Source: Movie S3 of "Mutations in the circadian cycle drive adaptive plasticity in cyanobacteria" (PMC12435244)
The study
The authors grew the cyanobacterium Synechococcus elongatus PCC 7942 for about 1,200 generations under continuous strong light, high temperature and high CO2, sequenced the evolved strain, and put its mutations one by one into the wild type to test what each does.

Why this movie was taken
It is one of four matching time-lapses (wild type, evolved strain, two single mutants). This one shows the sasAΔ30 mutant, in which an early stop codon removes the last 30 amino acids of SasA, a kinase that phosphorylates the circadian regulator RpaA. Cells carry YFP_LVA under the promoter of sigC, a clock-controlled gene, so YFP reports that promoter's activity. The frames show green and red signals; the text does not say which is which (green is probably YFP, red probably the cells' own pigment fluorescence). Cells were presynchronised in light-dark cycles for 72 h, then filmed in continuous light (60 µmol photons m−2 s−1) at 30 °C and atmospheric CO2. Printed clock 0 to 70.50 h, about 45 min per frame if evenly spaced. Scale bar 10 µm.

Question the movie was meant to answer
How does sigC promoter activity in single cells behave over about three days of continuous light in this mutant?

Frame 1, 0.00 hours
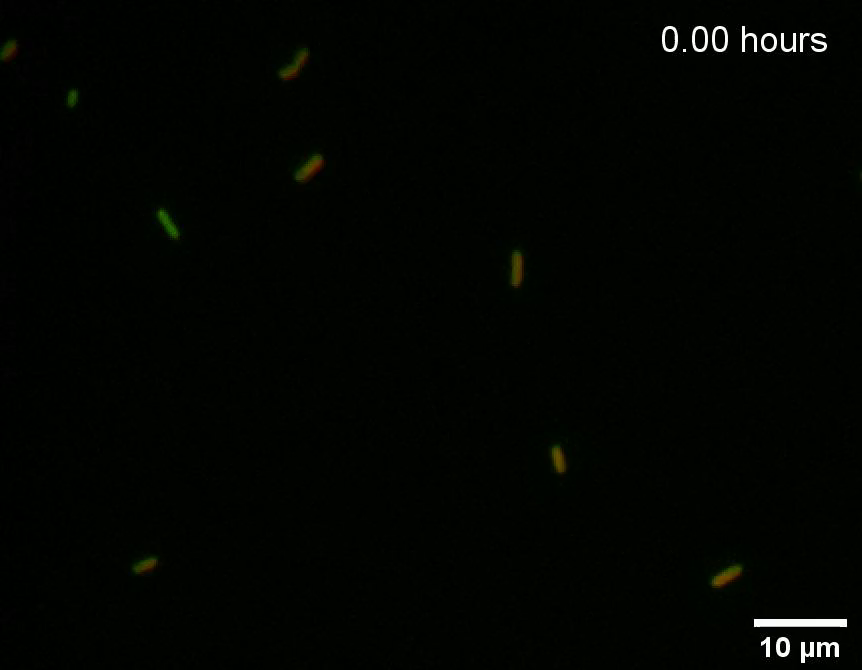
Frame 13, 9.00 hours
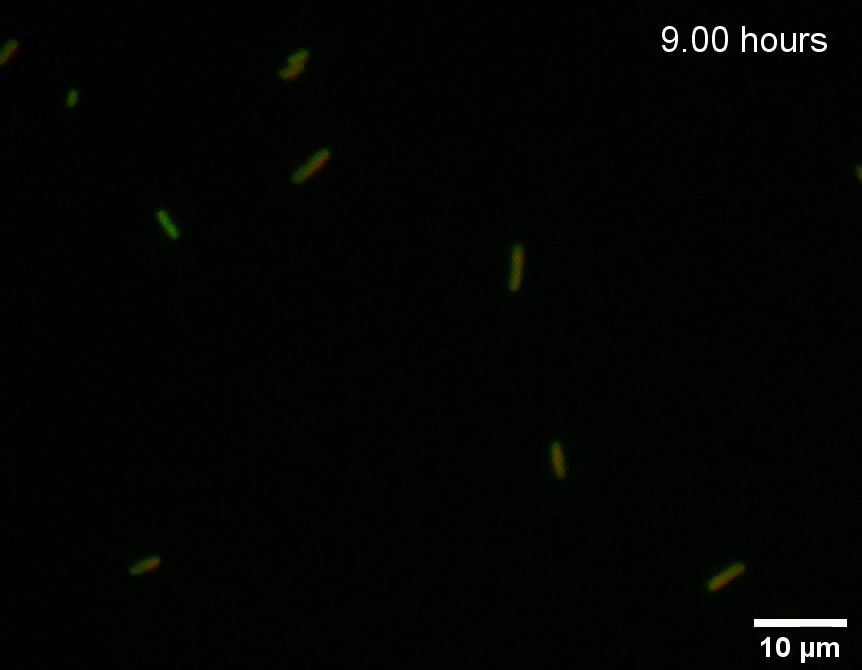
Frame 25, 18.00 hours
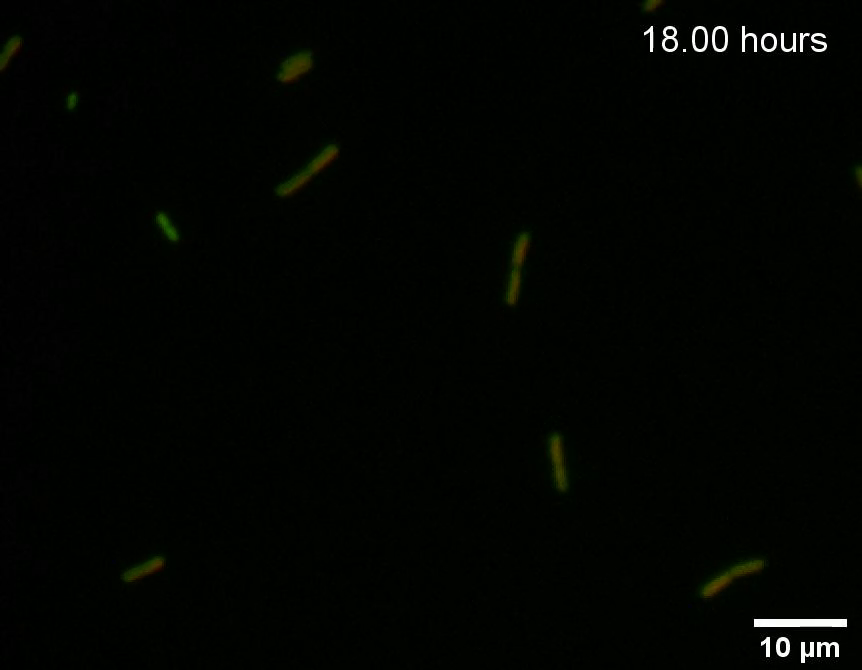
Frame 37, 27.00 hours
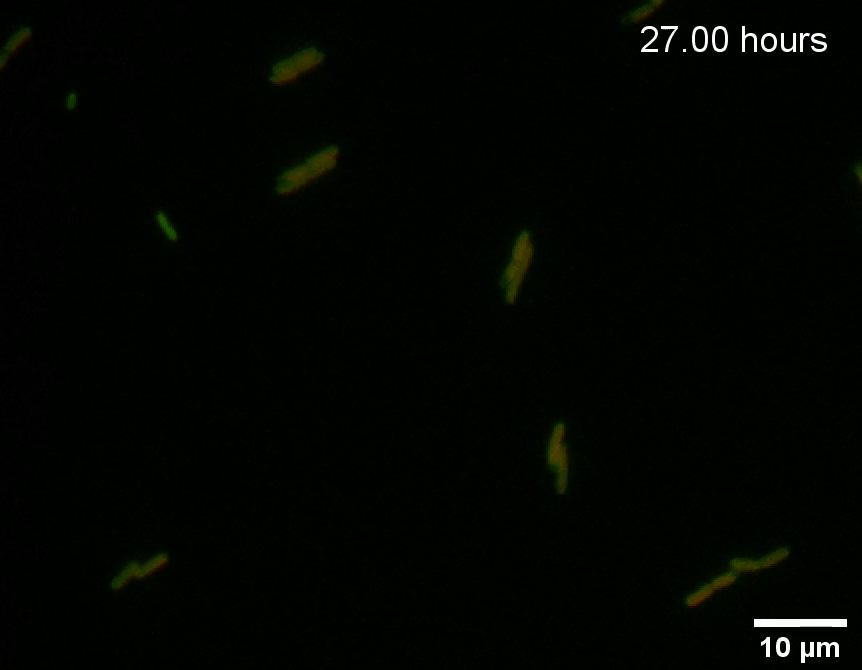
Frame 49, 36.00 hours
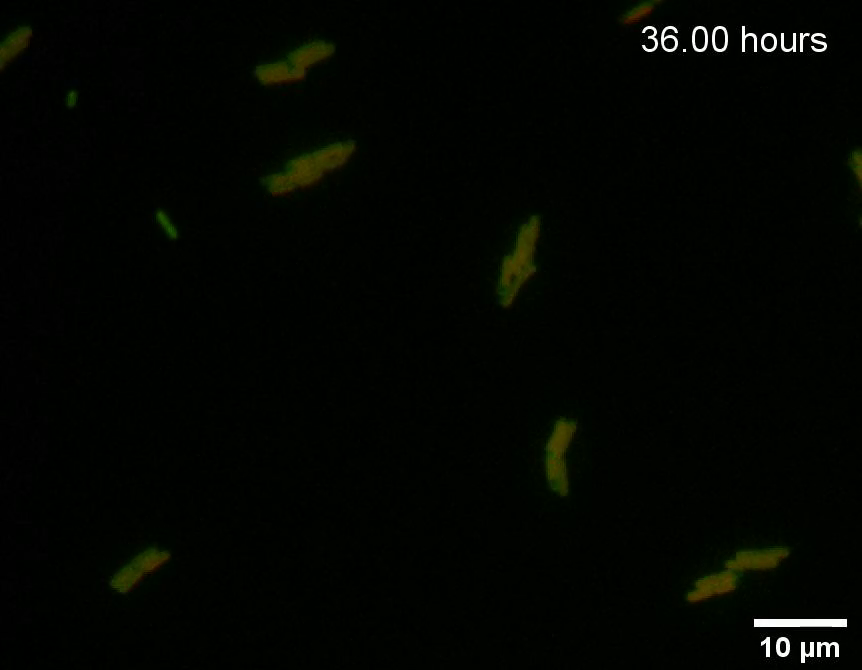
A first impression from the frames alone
SigC output lacks a pulse from the first cycle onward, rather than damping over days. Seen: after the early dip, YFP stays low and similar among relatives, then drifts slowly upward. No first-day pulse appears, even though the cells had just left 72 h of light-dark cycles. The earlier notes put any daily component at no more than about 3% of the mean, while the matching wild-type movie pulses daily. Established: SasA relays KaiC timing to RpaA. Inference: a strong rhythm that decayed, or lineages drifting out of phase, should leave an early shared pulse or bright and dim lineages later. Neither is seen, so the 30-residue truncation may block output almost completely even when the phases have just been set. Whether the flat level sits at the wild-type trough, mean or peak is unknown, and that would separate loss of RpaA phosphorylation from constitutive signalling.

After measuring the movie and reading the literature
Clock-kinase mutant shows no daily reporter pulse
In 6 of 6 founder cells and their colonies, blue-green algae whose clock kinase SasA lacks its last 30 amino acids show no daily pulse of a clock-controlled reporter even on the first day after light-dark training, which the source paper already plots; how much of the remaining green light is reporter is untested.

What cannot be tested comes first: the movies contain no reporter-free strain and no phosphorylation data, so the cause of the flat signal and its absolute level are inferred.

In Synechococcus, SasA passes timing from KaiC to RpaA, which drives dusk genes such as sigC (established). If the truncation only weakened upkeep of the rhythm, cells fresh from light-dark cycles should give a shared first pulse.

None does: 0 of 6 founder cells exceed the noise threshold on day 1 (range -2.4 to +3.9%), while wild type pulses in 2 of 2 regions (+63, +74%) and ParoK in 4 of 4. Day 2 is equally flat. An injected wild-type pulse at 15% strength is found in 6 of 6 colonies, but at 10% in only 3 of 6, so a smaller rhythm remains possible. Pulsing lineages out of step are unlikely, because colonies become more uniform with time. C11, with the same mutation, is flat too, but that is one colony.

Some measurements qualify the first reader. The 3% bound fails for day 1 alone (up to 6.2%, 3 of 6 above 3%), though red changes alongside. The early dip is over within about 2 h and larger in red in 6 of 6, unlike the 8 h wild-type fall. The later rise shrinks from 1.13-1.32-fold to 1.01-1.13-fold at fixed depth from the colony edge, so colony geometry explains much of it. Red still rises 18-34% there, which argues against green being plain bleed-through.

The source paper already reports this. It calls PsigC in sasAΔ30 arrhythmic and plots single-cell traces without a shared first-day pulse (Fig. 4C), beside day-1 pulses in wild type, ParoK and hMT. Fig. 5E also addresses the open level question: sigC transcript is roughly 100-fold down by its colour scale, resembling ΔrpaA, though in high light and high CO2. That favours lost RpaA activation over constitutive signalling. A kaiA;sasA double mutant likewise has very low, non-rhythmic kaiBC output.

So 'output blocked from the first cycle' is probably right (about 80%) and expected for loss of SasA function. 'Almost completely' is not established: the limit is about 15% of wild type per colony, and only if the green is readable reporter. What remains is a caution: the rise in these traces may not be promoter activity. A reporter-free sasAΔ30 strain at identical settings would decide.

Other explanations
1. Rhythm present at release, damped within a day: about 4%. Needs a first pulse; 0 of 6 show one, and 15% of wild type would be seen in 6 of 6. Below 10% it is open.
2. Cells rhythmic but out of phase: about 3%. Day-1 traces are single founders; the largest free-phase bump is 8.8% (1 of 6), with red changing too.
3. Constitutive signalling with sigC held at mean or high: about 8%. Against: Fig. 5E repression. For: Fig. 4C late values of 1-3 AFU.
4. Reporter too dim to read, so a small residual rhythm cannot be told from none: about 35%, compatible with the best explanation. Untested for lack of a reporter-free strain.
5. Display or decoding artefact: below 3%. The same pipeline finds pulses in 2 of 2 wild-type and 4 of 4 ParoK regions. Absolute levels are not compared across movies: resolution differs, wild type has a red step near 29-30 h and defocus near 50 h.

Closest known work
Nearest: PMC12435244 (source, opened), same strain, reporter and movie; arrhythmia stated and plotted. Left as new: only a numeric upper limit (no pulse at or above about 15% of wild type in 6 of 6) and the geometry caveat on the rise.
PMC7205874 (opened): kaiA;sasA double mutant, severely lowered PkaiBC bioluminescence, no rhythm confirmed. Same: loss of SasA gives low, flat output. Differs: double mutant, other promoter, bulk.
PMC5199125 (opened): source of the single-cell PsigC-YFP reporter; sigC is an RpaA target; no sasA result found by keyword.
PMC12000584 (opened): single-cell clock mutants; no match for sasA.
PMC3161067 (opened): cites Iwasaki 2000 (SasA 'necessary to sustain robust circadian oscillation') and Takai 2006; neither opened.
PMC7766417 (opened): review of SasA to RpaA.
PMC13301164 (abstract only): rpaA deletion abolishes rhythm.
PMC3935230: not in the open collection.

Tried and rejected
Early dip as tail of a first reporter cycle: not supported; over within about 2 h, red falls more than green in 6 of 6.
First-day bumps in A, C, E: red moves too, so not shown to be reporter-specific.
Desynchronised lineages: within-colony variation falls, not rises.
Detection limit of 10% per colony: withdrawn; only 3 of 6 reach threshold, 15% is needed for 6 of 6.
Green as simple bleed-through of red: weakened by the fixed-depth test.
Pixel green-red correlation: inconclusive, colour compression differs between movies.
Absolute brightness against wild type: rejected, display scaling unknown.

